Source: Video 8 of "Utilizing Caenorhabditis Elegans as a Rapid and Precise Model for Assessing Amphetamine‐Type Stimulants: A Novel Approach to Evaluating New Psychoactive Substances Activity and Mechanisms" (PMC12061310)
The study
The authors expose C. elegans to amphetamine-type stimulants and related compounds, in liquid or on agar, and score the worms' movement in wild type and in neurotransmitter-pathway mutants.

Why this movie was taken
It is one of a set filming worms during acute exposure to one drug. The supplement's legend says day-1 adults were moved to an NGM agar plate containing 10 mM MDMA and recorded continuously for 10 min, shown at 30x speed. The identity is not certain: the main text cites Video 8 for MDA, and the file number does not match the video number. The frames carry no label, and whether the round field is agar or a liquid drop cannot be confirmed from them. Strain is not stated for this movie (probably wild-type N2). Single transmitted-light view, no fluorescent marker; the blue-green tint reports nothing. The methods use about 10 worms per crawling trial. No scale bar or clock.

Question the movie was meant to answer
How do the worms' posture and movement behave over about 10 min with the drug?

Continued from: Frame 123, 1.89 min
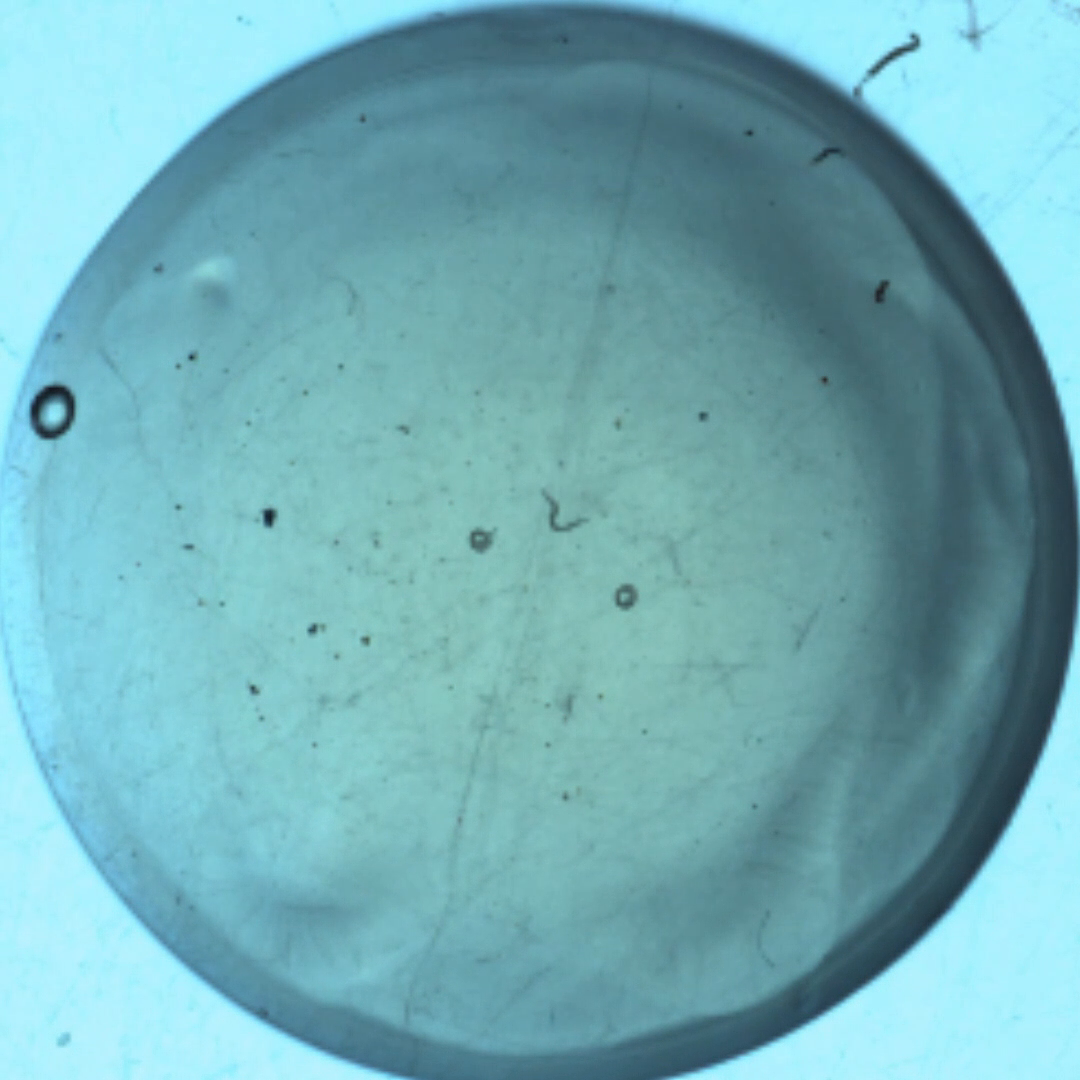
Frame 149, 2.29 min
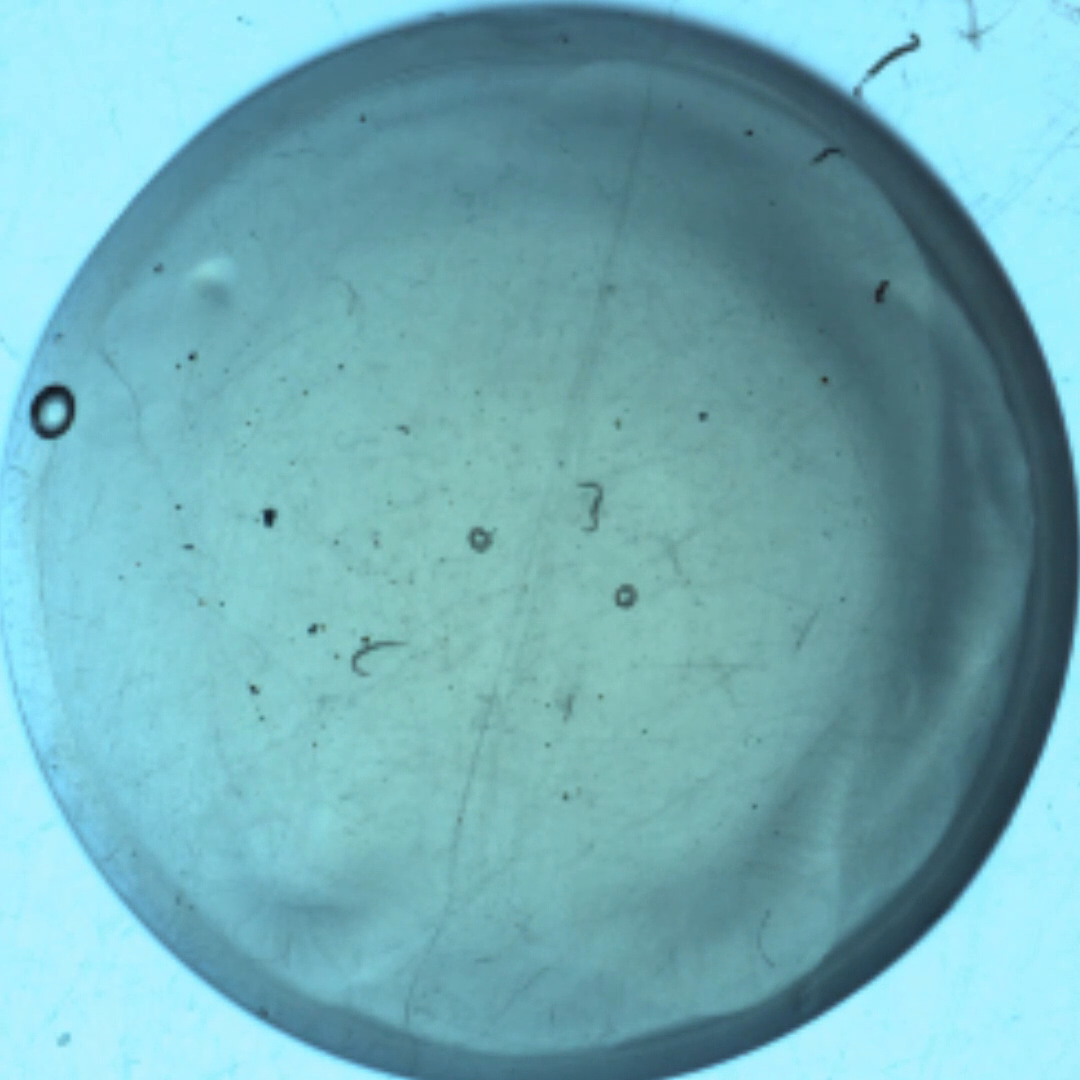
The fourth adult follows the others' early course, moving briefly and then stalling in a bend, while the second keeps circling. The newcomer appears by 1.95 min already bent, straightens into a shallow S about five seconds later and shifts by roughly a body length. By 2.15 min it has settled into a hook, curled at one end, that then barely changes. Its motor circuit can work at first, but movement fades within about 15 seconds of arrival, much as in the second and third worms. Such speed could reflect rapid drug entry or the end of a handling response; neither can be excluded.

The second worm makes about 1.4 turns of its tight circle in 24 seconds, covering some two body lengths of path while ending close to where it began. Its V, arch, C and S shapes succeed one another in a steady rotation with the same side inward, so its earlier hook was a reversible pause, not paralysis. The nearby rings and specks do not rotate, so flow is a poor explanation. Its muscle still makes propulsive bends, but with a persistent bias to one side.

The first and third worms stay tightly ringed, so responses differ sharply within one medium.

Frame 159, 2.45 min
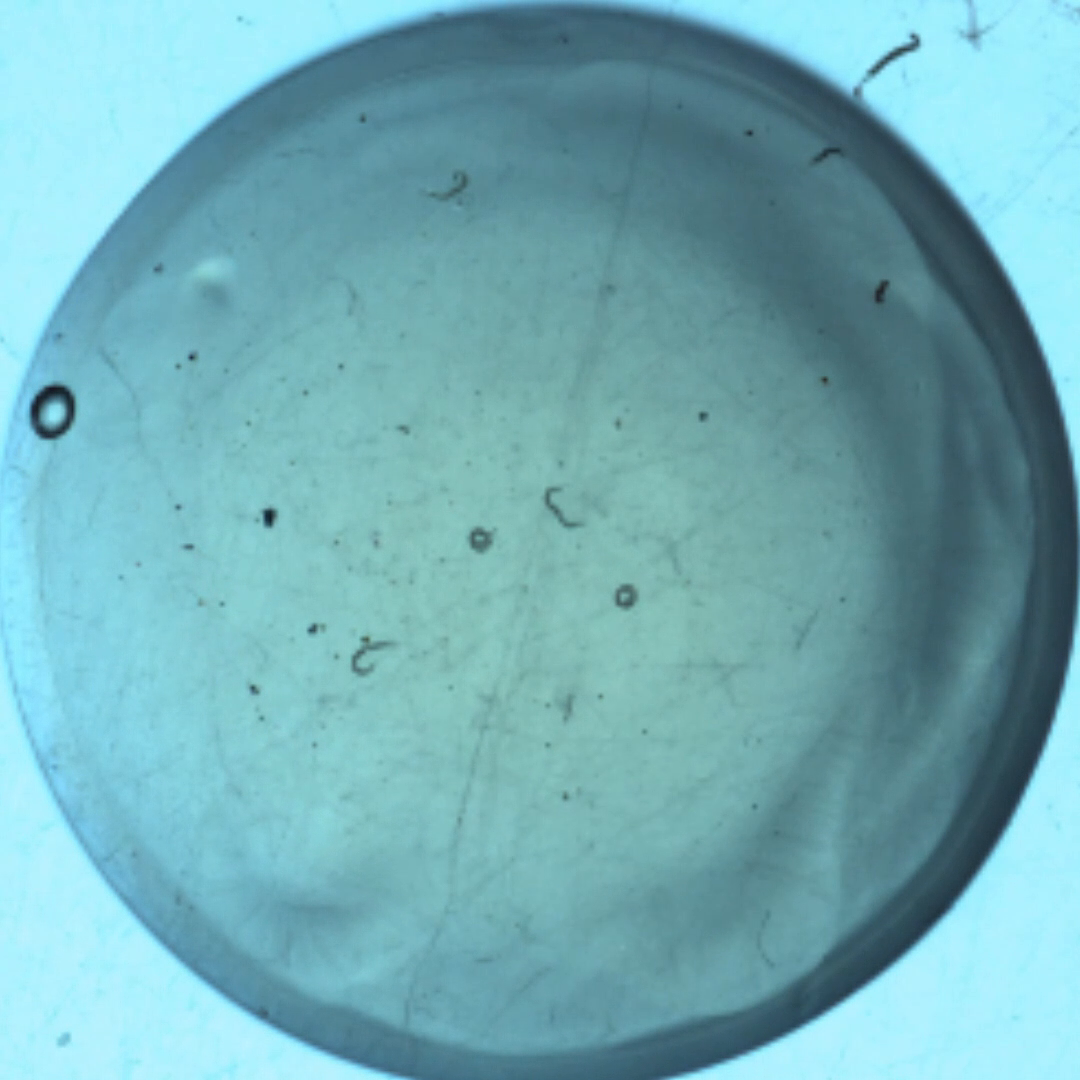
A fifth adult enters and stays where it is placed near the field's edge, bending but not travelling. Within about a second of release it lies with one end hooked and the rest extended, not in the tight coil of the second and third worms, so picking does not always cause full coiling. It loosens to a shallow S by 2.40 min, then curls one end again by 2.45 min. Its muscle can probably still reshape the body, but with only about eight seconds of exposure, handling explains this better than the drug.

The fourth worm's hook deepens as its long arm draws in, resembling the earlier slow closures. Tone is probably building on one side, though settling remains possible.

The second worm continues round its small circle, completing about half a turn, and its arch, S and open C keep the same side inward. It is still propelled by its bends, but the one-sided bias returns it to the same spot. The first and third stay ringed, keeping the divided response.

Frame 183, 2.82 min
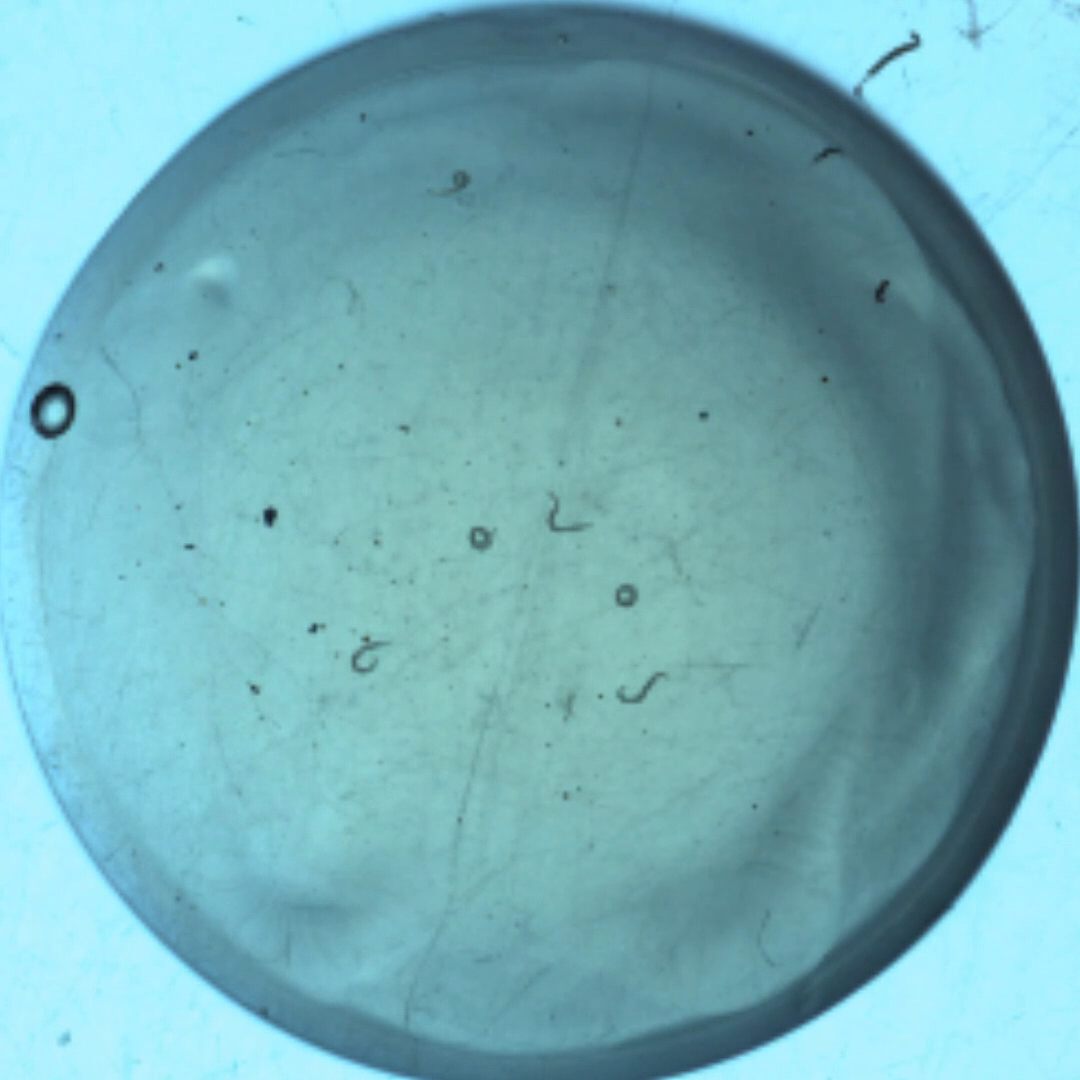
The fifth adult now stalls as the earlier arrivals did. Over about 20 seconds its hooked end winds into a small loop while the rest stays extended, with almost no travel. The curl is confined to one end, so body-wall muscle tone has probably become unbalanced in part of the body rather than along its whole length; whether this end is head or tail cannot be resolved. The fourth worm's hook also closes slightly further, slowly and without a counter-bend.

The second worm makes another full turn of its circle in about 20 seconds, so its U, arch, V and L shapes are one biased bend seen at successive headings. More than a minute after leaving its hook, it has not relapsed into a held bend, which argues against exposure time alone setting the degree of curling; uptake or sensitivity may differ between animals. Circling and ringing may be milder and stronger forms of the same one-sided imbalance, though that is a guess.

A sixth adult arrives just before 2.82 min in an S with opposing bends, so it is not locked to one side at entry. Its next half-minute offers another test of the early loss of movement. The first and third remain ringed.

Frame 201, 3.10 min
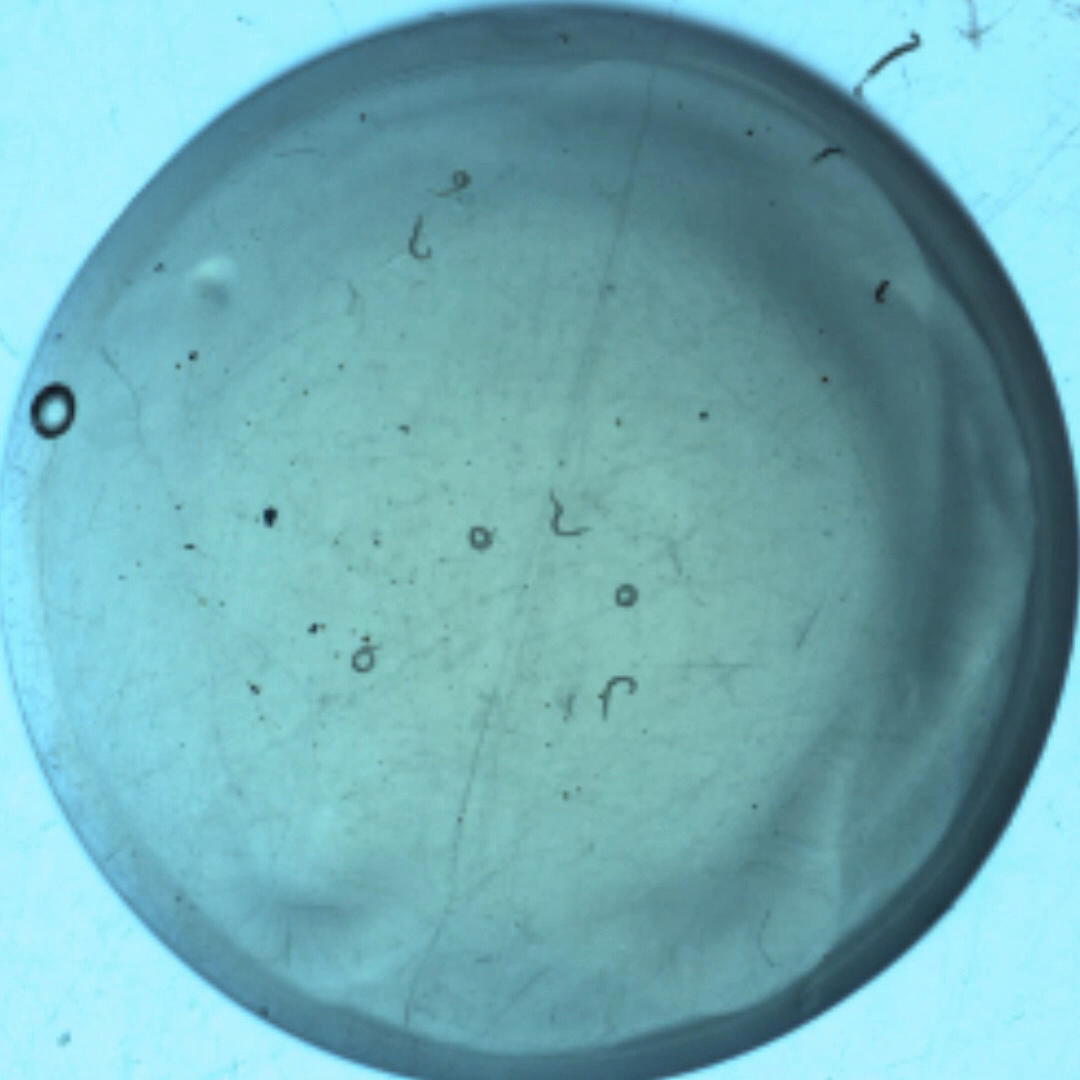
The sixth adult passes the test set in the last note the same way as most earlier arrivals: it moves, then locks into a bend. Its S flattens within about three seconds and flips to an arch by 2.91 min. By 2.96 min it has become a hook that then changes little for about eight seconds. Entering with opposing bends therefore did not protect it, so a coil imposed by the pick is not needed for the stall. Rapid motor imbalance is a plausible cause, but fading of a handling response or an effect of the medium could look similar.

The fourth worm draws in most of its projecting arm and nears a closed ring, making it the third to do so. This slow progression over about a minute suggests sustained one-sided muscle tone rather than a turn. The fifth stays looped at one end.

The second worm completes one more circle in about 17 seconds and returns to its starting point after some 1.5 body lengths of path. It remains the exception in still propelling itself, though its bends are steered to one side. A seventh adult has just appeared near the fifth, already hooked, too early to interpret.

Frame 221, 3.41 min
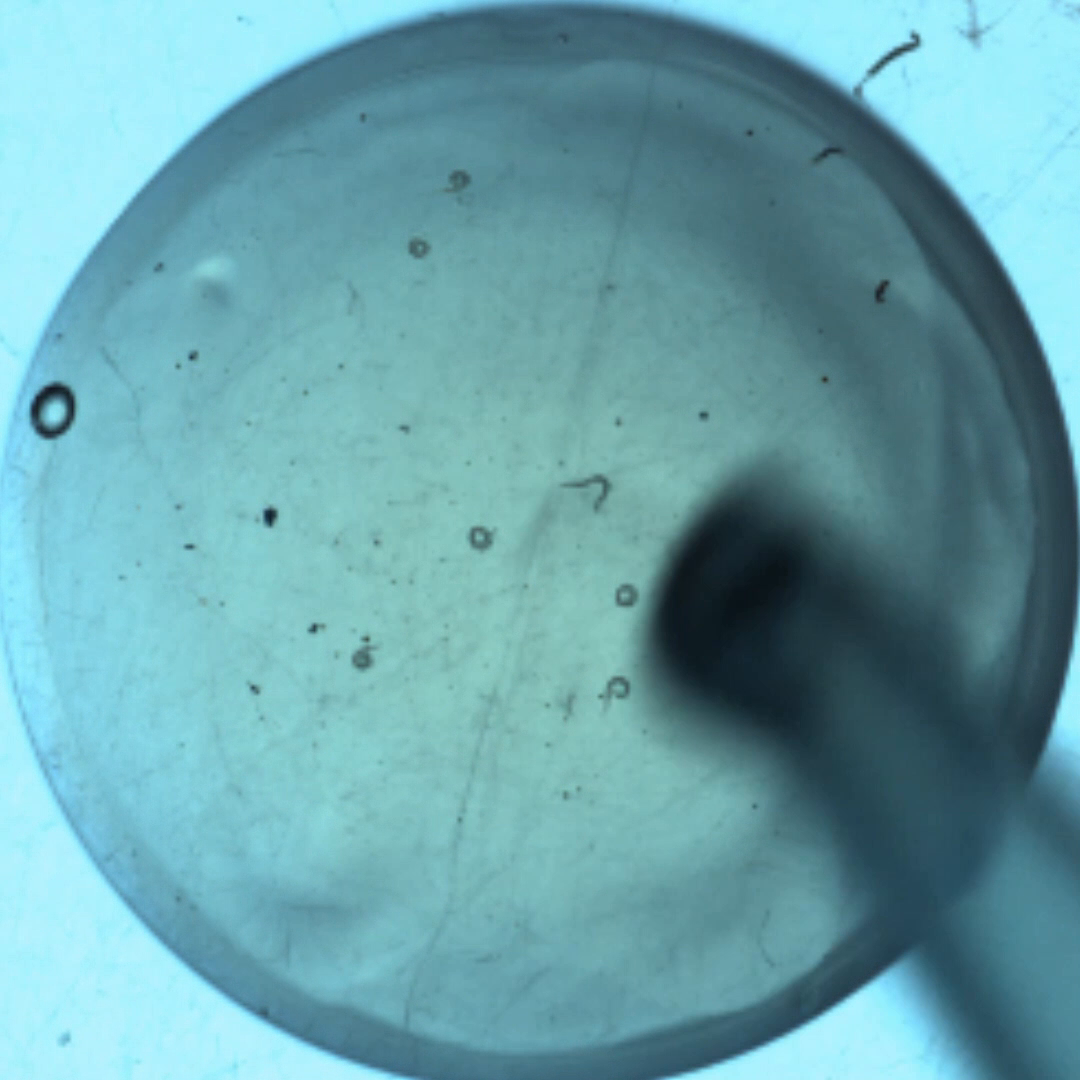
The seventh adult closes faster than most earlier arrivals: its hook is nearly a loop within about three seconds and a compact ring by 3.20 min, then stays put. One side's body-wall muscle probably shortens without an opposing counter-bend. Closure within seconds of arrival leaves little time for drug to cross the cuticle and shift monoamine release, so an immediate sensory or handling response, or the medium itself, may start the curl; a drug effect could then help maintain it.

The sixth worm, apparently stalled earlier, was still closing. Its hook winds in steadily to a small loop with a short projecting end, so loss of travel comes before full curling. The fourth worm tightens into a compact coil.

The second worm's circling falters: after about half a turn its C winds into a small loop by 3.34 min, with the side that faced inward still concave, then opens within about four seconds. In this animal the circling bend can deepen into a coil and release again, which suggests that the two are degrees of one imbalance, although disturbance from the returning pick could have contributed to the release. The first and third stay ringed.

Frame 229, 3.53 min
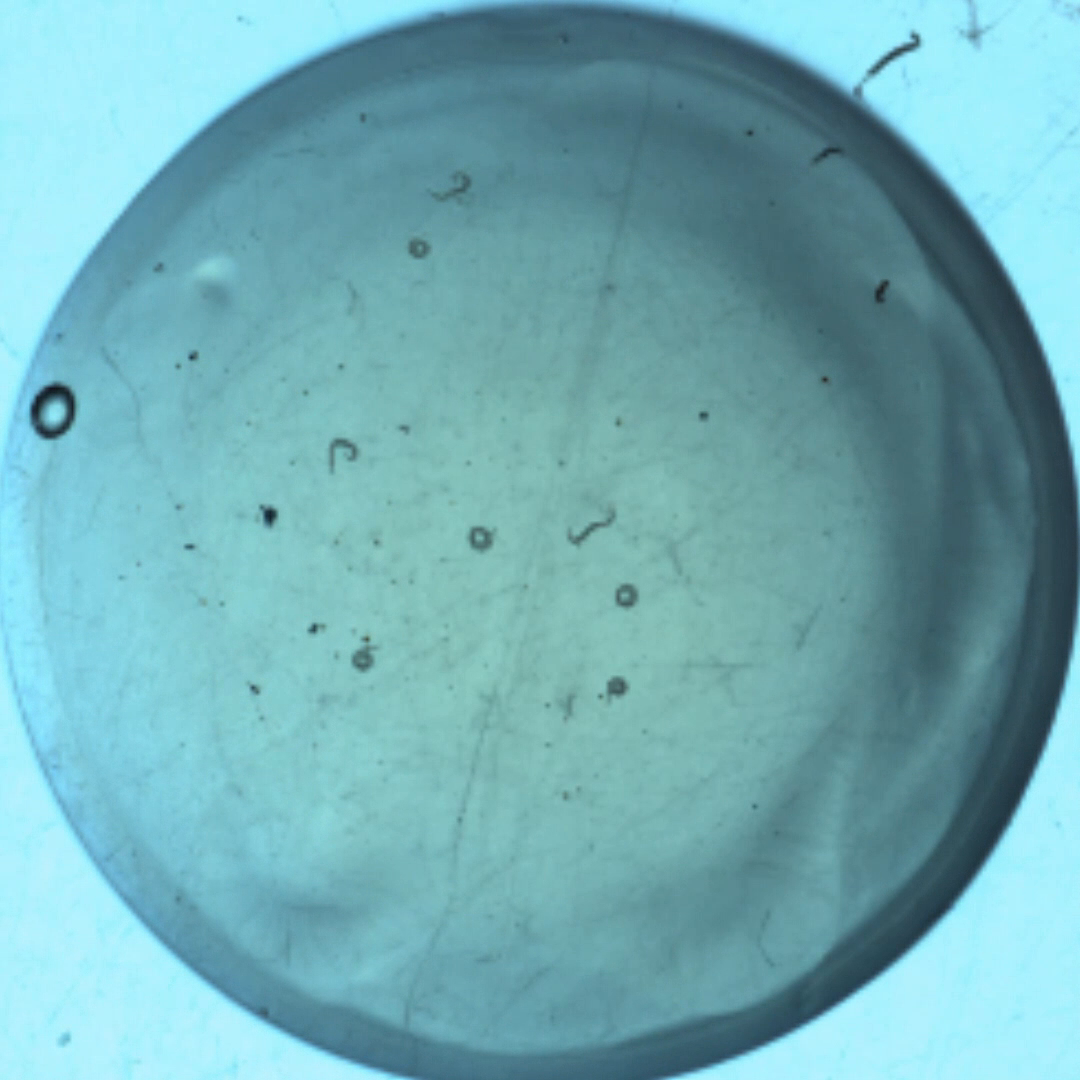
The fifth adult now begins to uncurl, so coiling in this group is reversible. Its end loop holds until about 3.45 min, then opens by 3.51 into a shallow S with one hooked end and an extended arm. This follows roughly a minute of partial curling, so one-sided body-wall muscle tone can relax or be opposed without the worm being removed from the field. An intermittent, spasm-like imbalance fits better than irreversible paralysis, although medium movement from the pick could have helped free it.

The sixth worm goes the other way: its loop tightens within about two seconds, then becomes a compact coil. The second, free of its brief fold, resumes circling in the same direction and completes more than half a turn. The other ringed worms hold their posture despite the renewed handling.

An eighth adult comes in looped near the hair at 3.50 min and has opened to a hook about two seconds later, too early to attribute its bend to the drug.

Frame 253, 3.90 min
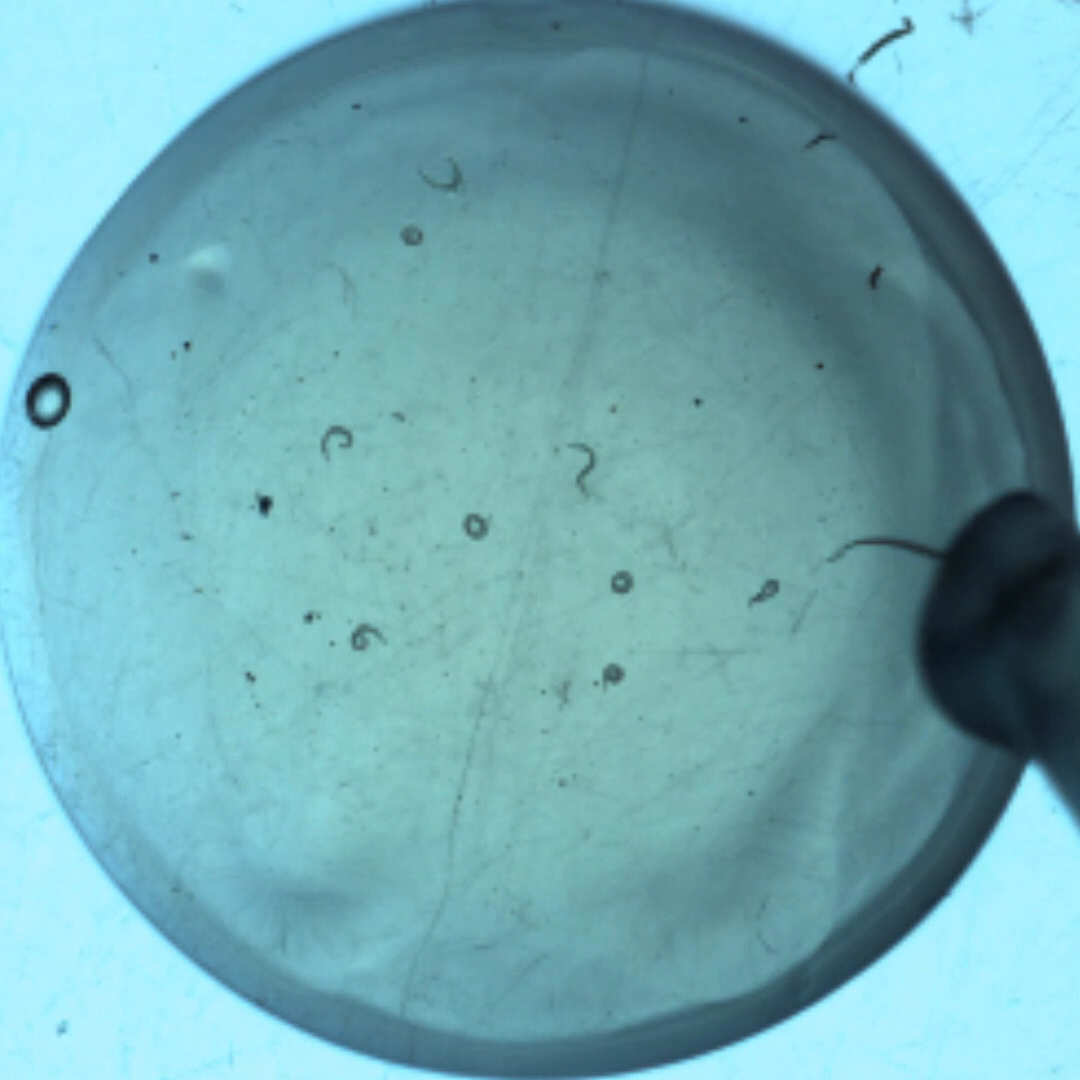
A second coiled adult now frees itself, so the curl looks increasingly like a state worms can enter and leave. The fourth worm, ringed for about half a minute, stays closed until about 3.72 min, springs open to a C within about four seconds, then partly rewinds into a loop with one extended arm. The pick is out of view as it opens, so handling is a poor explanation. Abrupt opening and rewinding suggest that muscle on the outer side of the bend briefly wins, or inner-side tone lapses, before the imbalance returns. This also argues against permanent trapping by the medium.

The fifth worm unhooks by 3.59 min but then holds an open arc for about 20 seconds, so uncurling has not restored locomotion. The eighth stalls as a hook and rounds slightly. The second makes about 1.3 turns of its circle, folding again into a narrow U near 3.8 min and reopening within seconds. The sixth keeps its coil, as do the other rings. A ninth adult has just appeared beside the pick, already looped at one end, too early to blame the drug.

